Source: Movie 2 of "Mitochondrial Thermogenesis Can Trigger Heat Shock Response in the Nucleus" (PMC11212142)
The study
The authors treat cultured human cells with FCCP, a protonophore that lets protons into the mitochondrial matrix and uncouples respiration. They ask whether heat made inside mitochondria affects HSF1, a heat-sensitive transcription factor.

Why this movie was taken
It is the wide view of a live recording of U2OS cells stably expressing HSF1-EGFP (green; reports where HSF1 is and how much there is). It is a single panel with many cells, imaged at 37 °C. The legend of the companion close-up gives the schedule: normal growth medium 0-10 min, medium with 100 µM FCCP 10-40 min, then fresh medium without FCCP 40-120 min. The printed clock runs from 0 to about 2 h 17 min, so how exactly the medium changes line up with the clock is uncertain. The frame interval is not stated. Scale bar 100 µm.

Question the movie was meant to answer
Does the distribution of HSF1-EGFP in the cells change while FCCP is present or after it is removed, and if so, when and in how many cells?

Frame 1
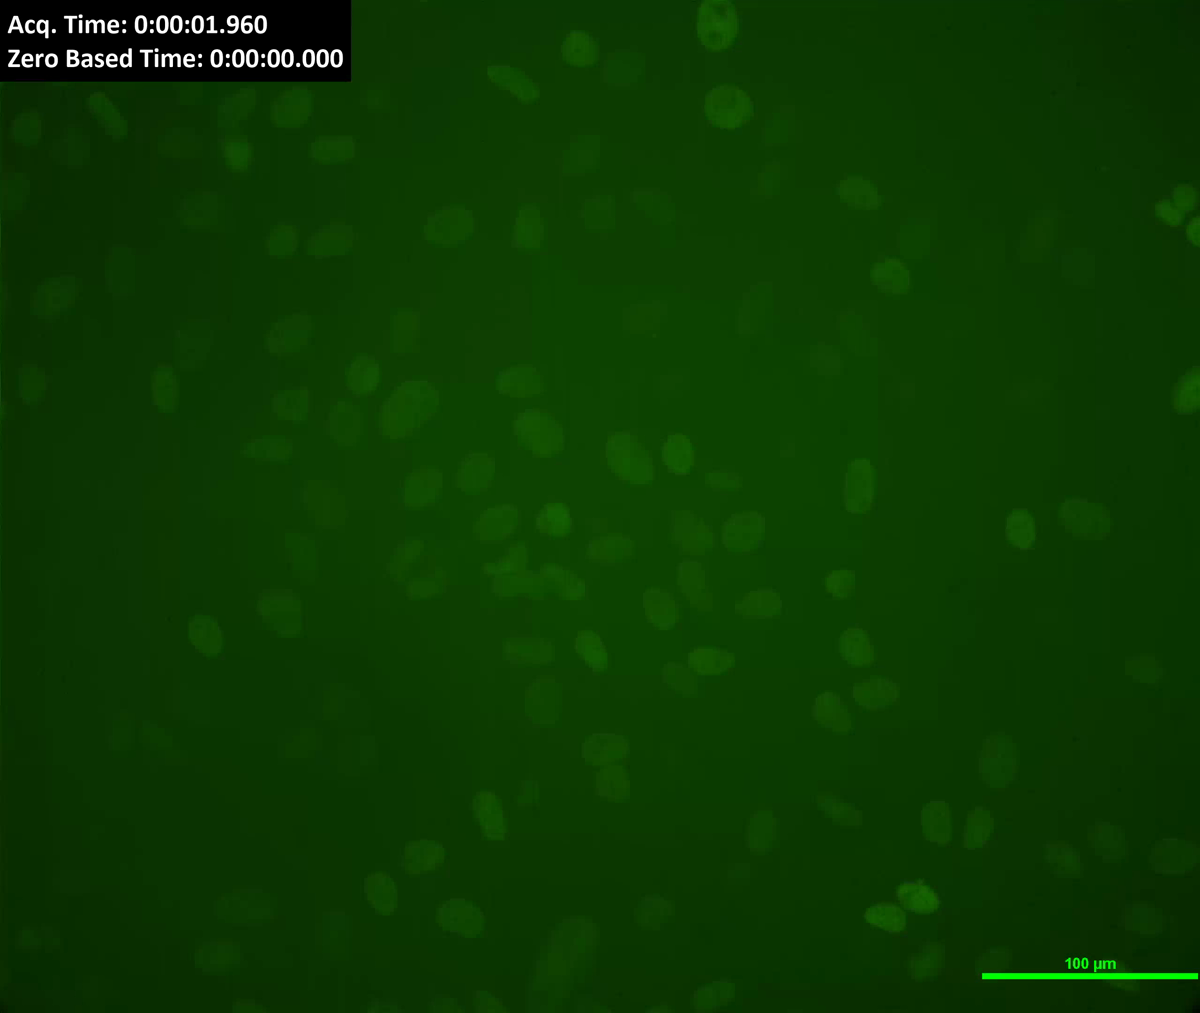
These human osteosarcoma (U2OS) cells carry HSF1-EGFP, a tagged version of the transcription factor that switches on chaperone genes when proteins start to misfold. From other work, unstressed HSF1 is mostly an inactive monomer restrained by chaperones such as HSP70 and HSP90. Heat or misfolded protein frees it to form trimers that bind heat shock elements, and in human cells many of these gather on satellite III repeats as bright nuclear stress bodies. FCCP will probe this switch by carrying protons across the inner mitochondrial membrane, so that respiration releases the gradient's energy as heat instead of making ATP. It also lowers ATP and acidifies the cell, so a response alone would not single out heat.

At the start, in normal medium at 37 °C, the cells look unstressed. HSF1-EGFP fills oval nuclei smoothly, with no distinct foci at this magnification, and a nucleus at the top edge shows dark patches that are probably nucleoli excluding it. Cytoplasm is hard to tell from the background haze, so a small cytoplasmic pool cannot be ruled out. Nuclei differ in brightness, probably because cells express different amounts of the reporter, although focus and uneven illumination may contribute. Each nucleus is therefore best compared with its own baseline.

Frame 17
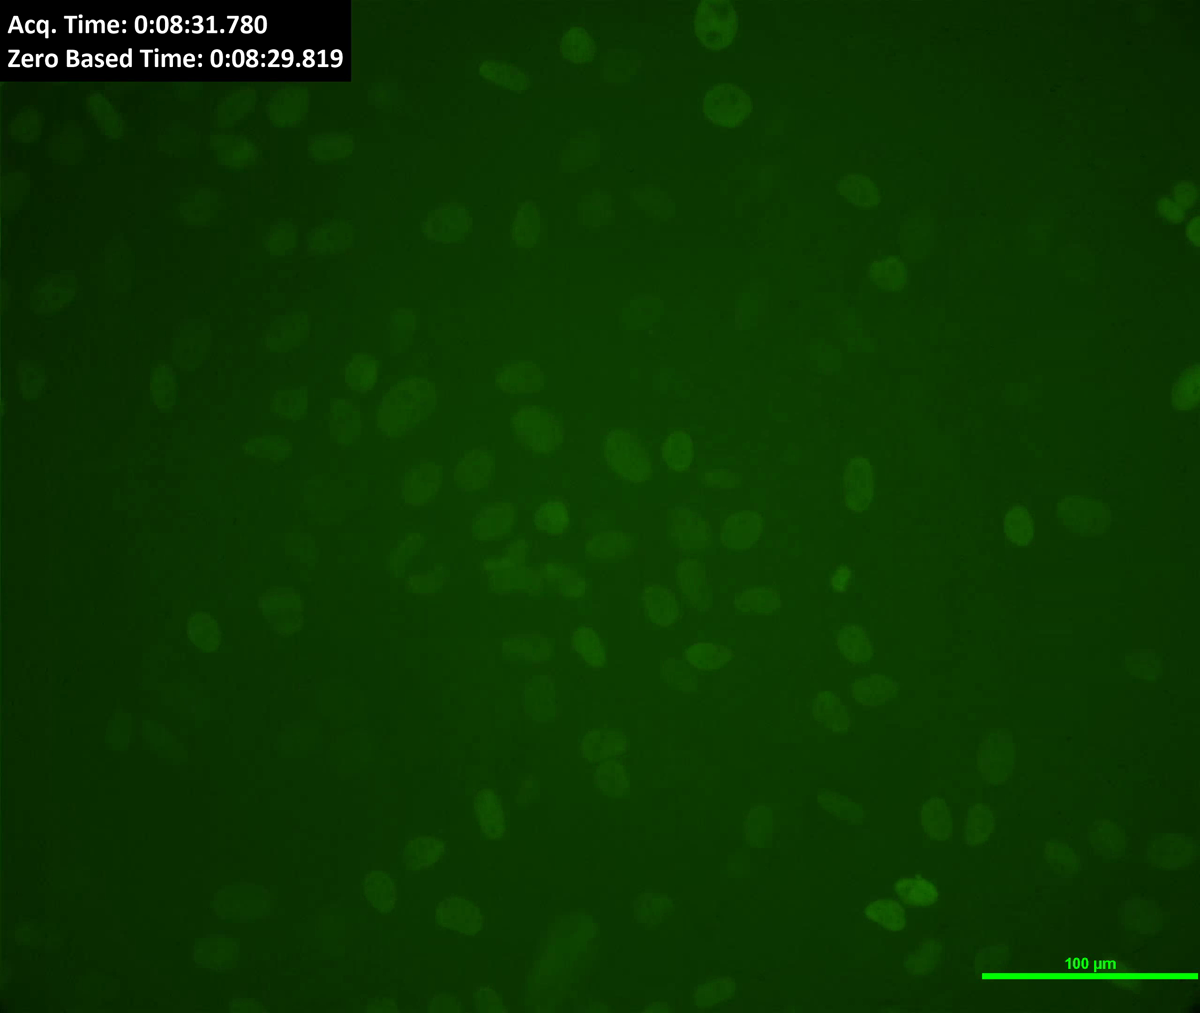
Across the population, HSF1 stays in its resting arrangement through this interval, which the schedule places before FCCP. Nearly every nucleus keeps smooth HSF1-EGFP with no clear new foci, so 37 °C and repeated illumination alone have not visibly activated it. The background haze varies between frames, so slight dimming is not evidence of HSF1 loss.

One cell beside the central cluster does change. Its rounded nucleus becomes irregular within about 2.5 minutes, then shrinks from roughly 120 to 85 square micrometres into a compact, brighter body that is bar-like by 5.5 minutes. Its total HSF1-EGFP stays about the same, so the protein is being concentrated rather than lost. A chromosome plate seen edge-on could look bar-like, but live imaging in mouse stem cells finds HSF1 excluded from mitotic chromosomes (PMC10250243), so a contracting, possibly dying cell is the better guess. Separation into two daughter sets would argue otherwise. A change in one cell before FCCP is not a population stress response, and this compact signal should not be counted as a stress body.

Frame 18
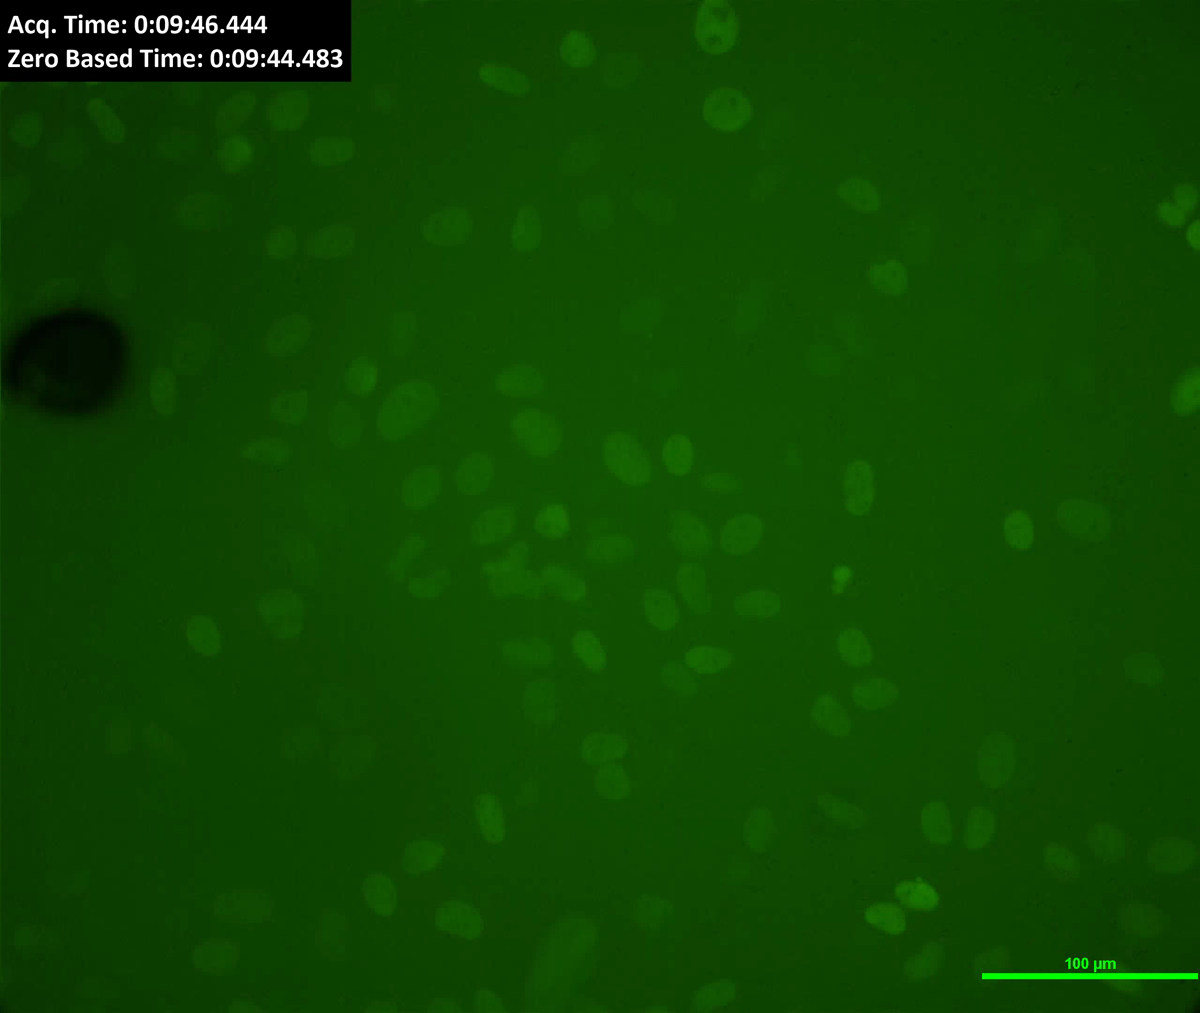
HSF1 remains in its resting, diffuse nuclear state: nuclei across the field keep their smooth HSF1-EGFP signal with no clear new foci. FCCP has probably just arrived, because the clock skips about 75 seconds instead of the usual 30, the field shifts slightly and a dark, out-of-focus body, probably an air bubble, appears, all near the scheduled 10-minute medium change. FCCP could depolarise mitochondria within seconds to minutes, but this reporter would not show that step. It would show only later HSF1 clustering. The haze also brightens between cells, so the glow probably comes from the medium or optics rather than from extra HSF1, and at least one nucleus is hidden by the dark body.

The condensed cell beside the central cluster has changed from a bar to a compact bright body with a smaller lobe. Two matched daughter sets are not resolved, so this looks more like continued contraction or fragmentation of a dying cell than chromosome separation, although the view is too coarse to settle it.

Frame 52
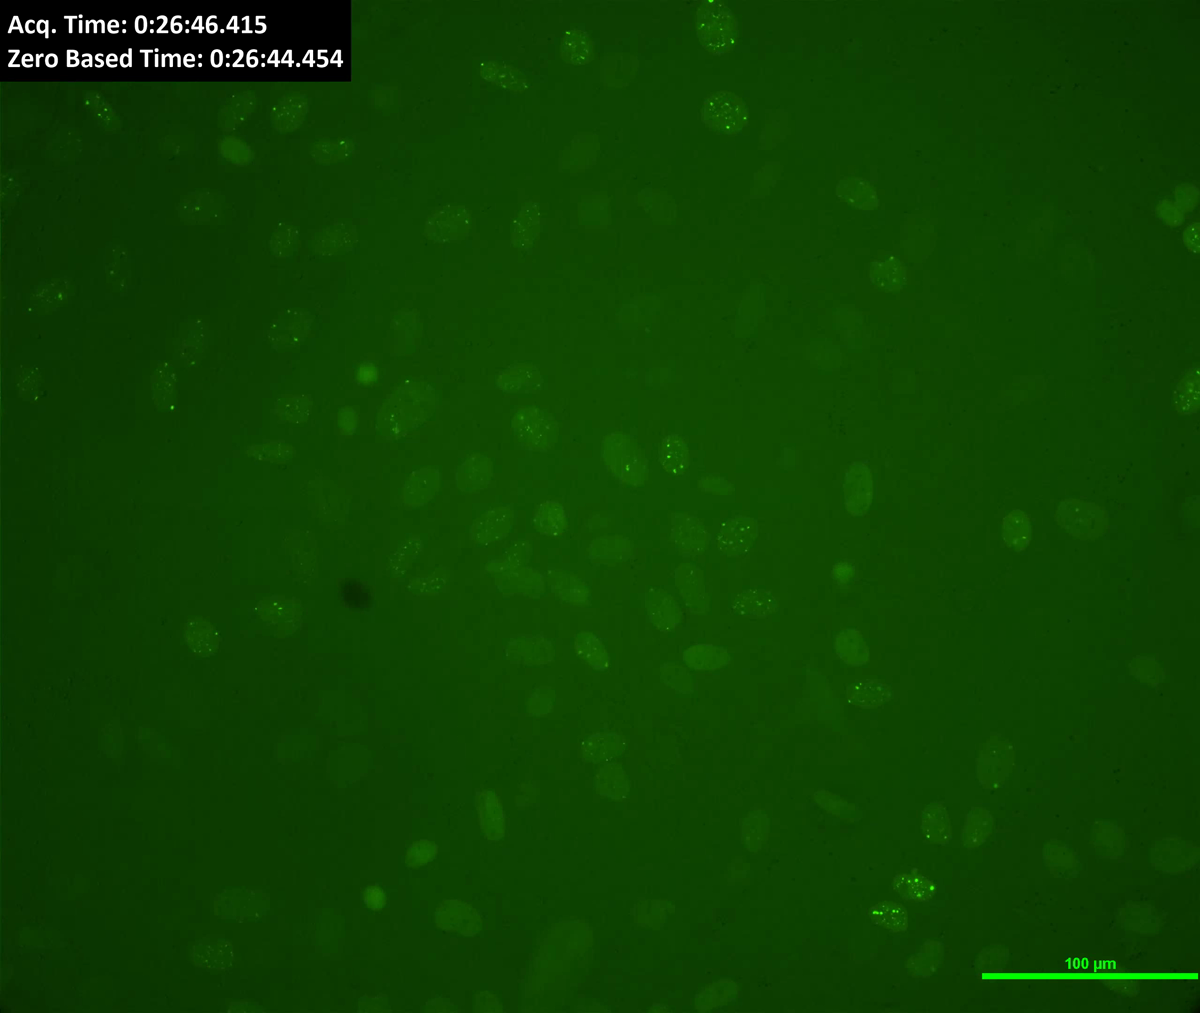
HSF1 is now switching from its diffuse state into nuclear foci across much of the population, about 4 to 17 minutes after FCCP's probable arrival. The first points appear in left-edge nuclei by about 14 minutes; by 18 minutes foci are clear in several nuclei on the left and in the bright neighbouring pair at lower right, and by 27 minutes about 60% of roughly 100 discernible nuclei carry them. This speed suggests that existing HSF1 is clustering rather than being newly made. Foci that persist and brighten in place, as at one nucleus's rim, fit stress bodies anchored on chromatin, probably satellite III repeats. Mitochondrial heat, ATP loss, acidification or oxidants could each be the trigger; HSF1 activation by the related uncoupler CCCP has been linked to mitochondrial oxidants (reviewed in PMC10757924).

Onset varies between cells, and several nuclei remain smooth. Two at lower left and one left of the cluster instead shrink into compact, bright, focus-free bodies; one falls to about half its earlier area. They may be cells rounding up as energy fails, or dying. The earlier condensed cell has become one small round body without daughter sets, so mitosis is unlikely there.

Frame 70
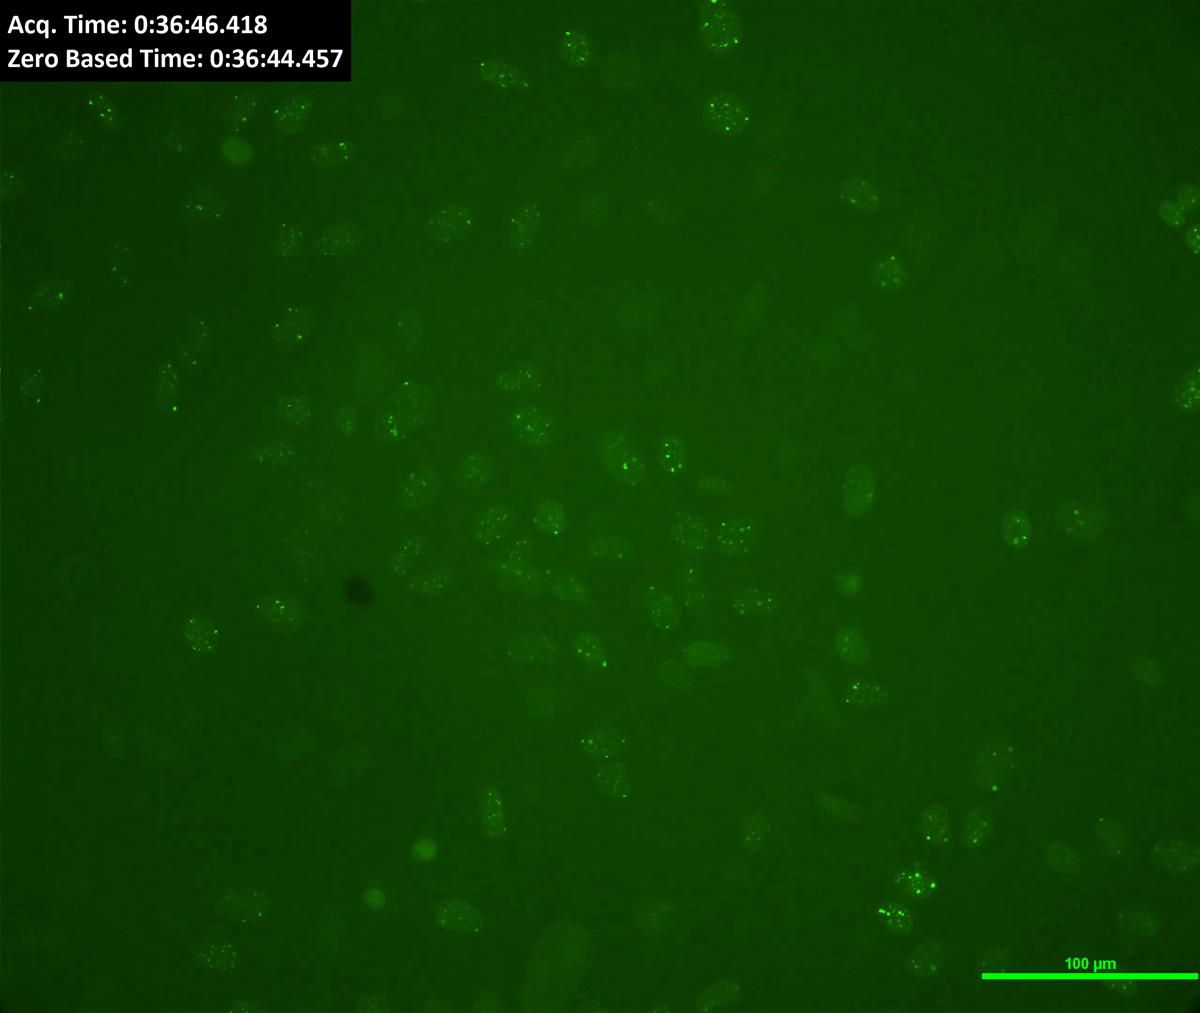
HSF1 activation is still spreading and deepening, with FCCP by schedule still in the medium. About 80% of the roughly 100 discernible nuclei now carry foci, including late responders that were almost smooth at 27 minutes: the elongated nucleus below the central cluster gains distinct points by about 30 minutes, and several dim nuclei at lower right follow. Early responders, such as the bright pair at lower right, keep their largest foci in place, so the assemblies are stable and the stress signal has probably not been resolved. The nucleoplasm between foci dims to roughly 80% of its early-FCCP level while the nuclear average barely changes, as expected if diffuse HSF1 is being drawn into the foci.

Staggered onset probably reflects different chaperone reserves, HSF1 levels or mitochondrial load. A few nuclei remain smooth, including an oval one low in the central cluster. One compact, focus-free nucleus at lower left rounds up further. The compact body left of the cluster turns within about 1.5 minutes, near 29 minutes, into a larger, dim, blurred patch at the same place, so that cell probably rounded up and lifted above the focal plane rather than detaching.

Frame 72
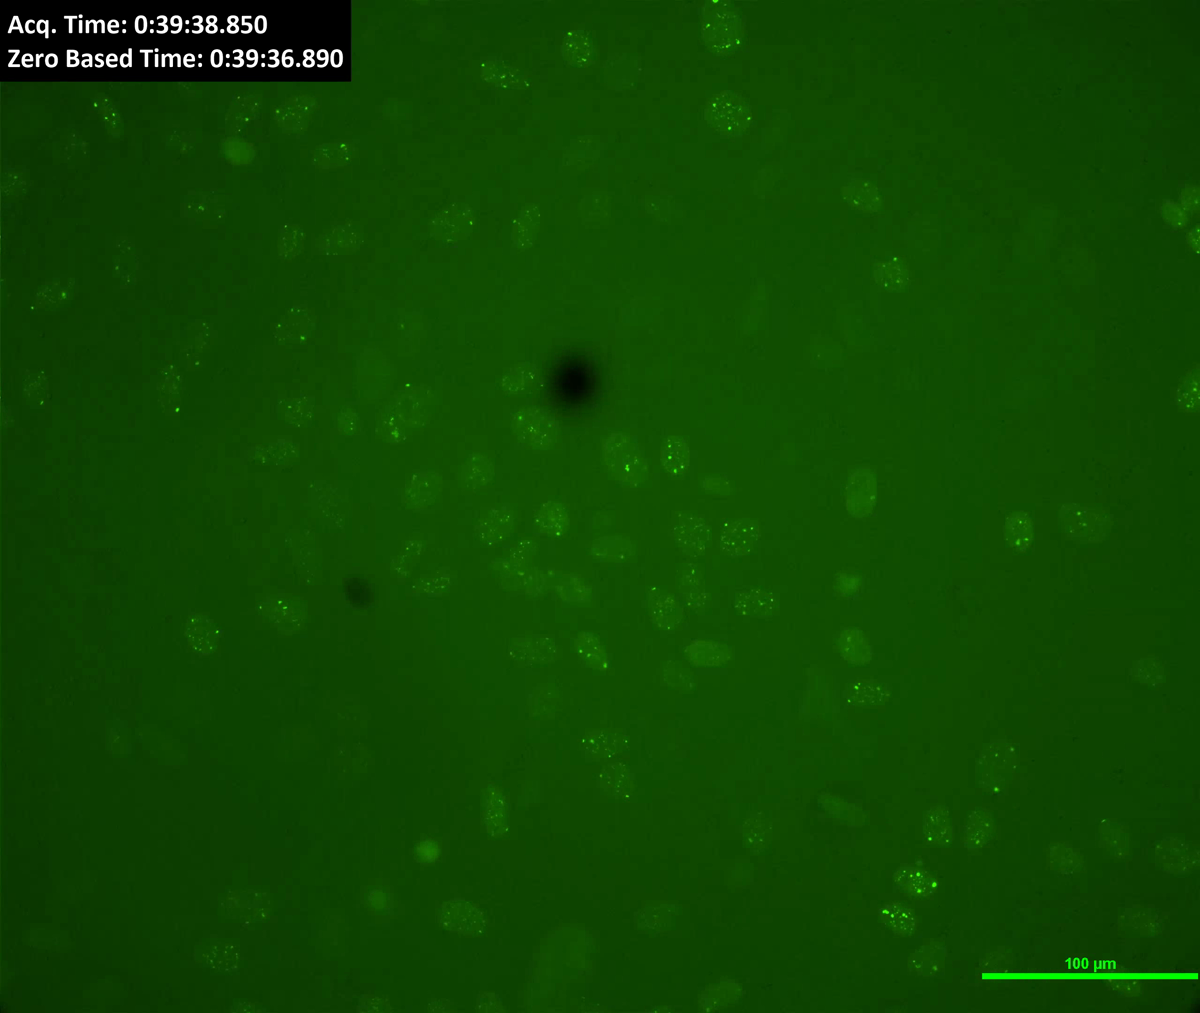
HSF1 remains activated: about 80% of discernible nuclei still carry foci, as at 37 minutes, and the bright pair at lower right and the pair above the central cluster keep their largest foci in the same places. No clear new wave of responders appears, and the smooth oval nucleus in the cluster stays smooth. Some foci look softer against the nucleoplasm, but a slight refocus and brighter haze could explain that, so it is not evidence of disassembly.

FCCP removal has probably just begun. The clock jumps more than two minutes between successive frames, from 36:46 to 39:08, after which the field has shifted and a new dark, out-of-focus body, probably a bubble, is present. If so, mitochondria may be starting to repolarise, but HSF1 has not visibly let go. With purified proteins, HSP70-family chaperones and DNAJB1 pull HSF1 trimers off DNA, and this needs ATP (PMC7360973), so a lag would be expected.

One compact nucleus at lower left blurs and dims across the exchange, consistent with a rounded, loosely attached cell lifting; this does not show that it is dead.

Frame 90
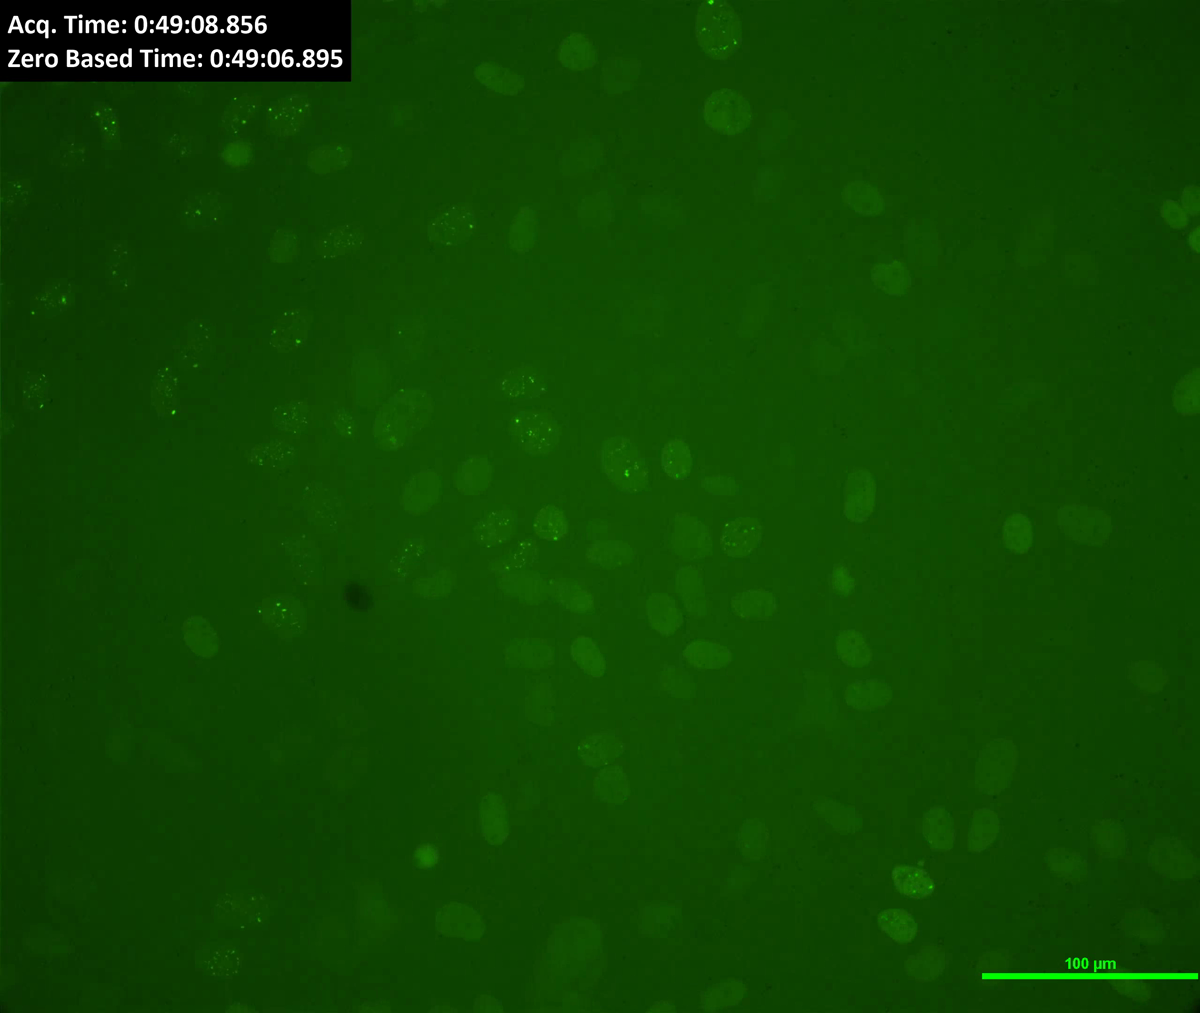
HSF1 is now leaving its nuclear foci in many cells, within roughly 3 to 12 minutes of the probable FCCP washout. Foci fade in place and the nuclei turn smooth: some on the right and the elongated nucleus below the cluster are almost clear by 44 minutes, and much of the central cluster and upper right follow by 47-49 minutes, so about half of discernible nuclei still carry foci. Each nucleus lets go quickly once it starts, typically losing most of its focal signal within 2 to 4 minutes, while the starting times are spread more widely. Nuclear outlines stay sharp and adjacent cells still carry foci, so defocus is an unlikely explanation. Nucleoplasm brightens by about a tenth on average as nuclei clear, although smooth neighbours dim slightly, which suggests that HSF1 is dispersing rather than being degraded.

Clearance is uneven. Many cells at upper left and some in the cluster keep foci, while the bright lower-right pair retains only weakened remnants. The delay could reflect slower local washout, greater HSF1 loading or weaker chaperone capacity. Repolarising mitochondria probably restore ATP for HSP70-driven release, but less heat and recovering pH would also fit, so reversal alone does not identify the trigger.

